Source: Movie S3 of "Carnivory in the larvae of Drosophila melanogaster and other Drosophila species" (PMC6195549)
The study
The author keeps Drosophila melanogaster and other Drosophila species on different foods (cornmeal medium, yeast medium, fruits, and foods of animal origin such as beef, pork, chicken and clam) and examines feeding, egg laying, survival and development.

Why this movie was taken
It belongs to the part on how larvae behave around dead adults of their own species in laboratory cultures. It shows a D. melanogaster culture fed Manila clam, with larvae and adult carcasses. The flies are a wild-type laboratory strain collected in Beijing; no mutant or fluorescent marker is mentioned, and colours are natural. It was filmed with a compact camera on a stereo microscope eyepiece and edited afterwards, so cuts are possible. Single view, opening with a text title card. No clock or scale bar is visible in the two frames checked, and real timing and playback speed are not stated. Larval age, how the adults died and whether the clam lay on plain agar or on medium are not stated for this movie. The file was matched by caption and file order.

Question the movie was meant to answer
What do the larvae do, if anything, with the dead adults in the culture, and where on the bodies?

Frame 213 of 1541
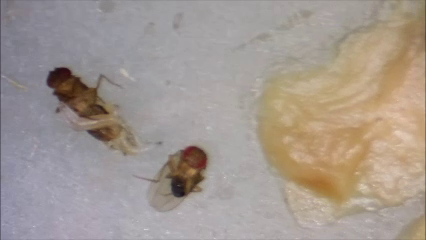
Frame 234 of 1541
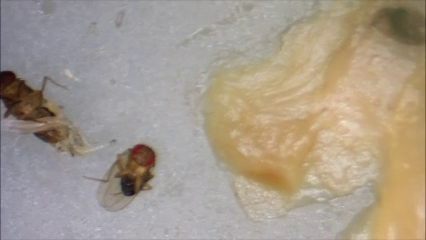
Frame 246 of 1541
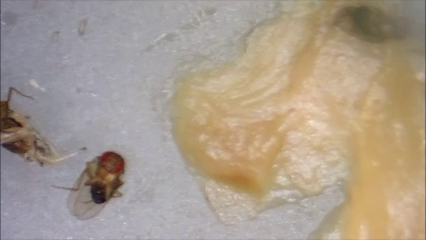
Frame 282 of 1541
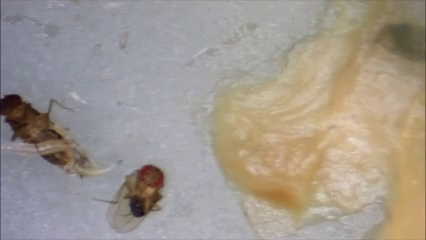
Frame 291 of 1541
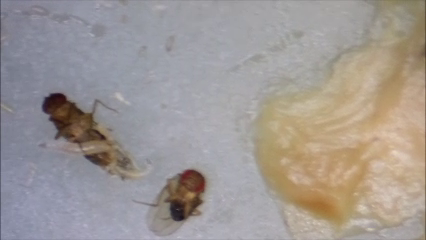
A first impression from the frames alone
The clearest carcass larvae sit tail-in and head-out, the reverse of the expected feeding posture. Seen: the rear larva (to about 527) and the crosswise larva (throughout) keep their hind parts at or in the abdomen while their dark-tipped heads search outside. Late in the movie, dark tips also project from the upper neighbour's mass. Established: larvae feeding in soft food usually dig head first and keep the posterior spiracles in air. Inference: these larvae may have turned inside the shell, be leaving a depleted or poorly aerated cavity, or be using the shell as a refuge or foothold. This bears on whether these views document consumption or mainly occupancy.

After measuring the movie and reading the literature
Maggots in dead flies: some heads face out
In one short film of maggots on dead flies, four of six maggots showed their heads outside a carcass for a while and two had their heads into one, so facing out is common here but is neither a rule nor evidence for or against eating.

What cannot be tested comes first. Swallowing is not resolved, no movie compares fresh with empty carcasses, and the only other carcass movie hides the body axis. Whether these views show eating or occupancy therefore stays open on pixels alone.

The posture itself is real. The black tip is the head: it leads crawling in both larvae tracked. After frame 520 the field is steady, without cuts or repeated frames. Of six larvae that can be followed at carcasses, four show their heads outside for some time and two are head-in or head-first. Of the four, hind parts in or at the carcass can be seen in two. The count leans toward the first reader, although buried heads are easier to miss.

The rear larva is tail-in only on its way out. It is clear by about frame 540-565, then comes back head-first along a leg and the thorax of the same carcass. Leaving is seen; abandoning a spent food source is not.

The crosswise larva is the strong case. Its hind part in the abdomen is almost still while the front sweeps, and it is head-out in every sampled frame. I first thought its head mainly worked over the carcass. Two scorings gave 28 of 40 and 26 of 41 frames on or touching it, but a random sweep over the same arcs would give about 38-90%. So outside feeding is not shown, and shelter is not excluded.

The lower neighbour is the opposite case: a quiet outer end and a mobile end within the opened abdomen from about 620 to 1330. A dark tip then appears under the wing, probably the same larva now facing out. The free crawler reaches the upper carcass head-first.

The expectation of head-down feeding comes from larvae in gel with spiracles at the air surface. A torn shell lying in air is another geometry, so a reversal is not by itself surprising; this is inference.

The source describes entry through the ventral abdomen and then the viscera, with no posture; its one carcass figure shows pierced bodies only. Red eye pigment in the guts of carcass-fed larvae was reported before, so eating of carcasses does not depend on this view.

Conclusion: mixed, changing postures in one short clip, most likely ordinary foraging (about 75%), with crowding possible. Anchoring or shelter remains possible, on one larva.

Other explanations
(1) Leaving a depleted or poorly aerated shell: the departure is seen in 1 of 2 larvae with visible hind parts in the shell (rear), but that larva returns to the same carcass. About 35% for the rear larva, under 10% for the crosswise one. Depletion and oxygen untested.
(2) Refuge or foothold: about 15% as main cause for the crosswise larva (1 larva). The still hind part fits it, and the null head-preference result does not count against it. No inert-tube or empty-shell test.
(3) Crowding in the abdomen: about 20% as contributor; a second head emerges at 589-649 and pale bodies move near the abdomen tip late. Numbers inside cannot be counted.
(4) Ends misidentified: under 3%; the black tip leads in 2 of 2 tracked larvae.
(5) Drift, splice, repeated frames: excluded after frame 520.

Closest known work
Nearest opened: PMC4585850 (passages): starved D. melanogaster larvae on intact adult carcasses gain red eye pigment in the gut, direct evidence of eating; no posture in the passages read.
PMC5584988 (passages): larvae in gel dig head-down with posterior spiracles at the air surface; this is the 'expected' posture, but in soft gel, not an air-exposed shell.
PMC6257210 (passages): larvae disperse to and consume adult carcasses; no posture in the passages read.
PMC7392940 (passages): vertical buried clusters in soft food.
PMC3156121 (abstract only): head sweeping before turns.
PMC6195549: source paper.
Left as new: only a description of head-out posture in 4 of 6 larvae at carcasses in one clip.

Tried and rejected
Two colour masks of the carcass failed (one took in the background, one leaked right of the body), so chance was computed from a hand-drawn outline, and it varies with assumed reach. My earlier claim that the crosswise head mostly works over the carcass is withdrawn: it does not exceed chance. Automatic tip detection under the lower wing did not discriminate, and dark-pixel counts in S4 gave no usable stroke rate. Head positions were scored by one viewer, not blind. Searches for tail-in or shelter posture found nothing, which does not prove absence.

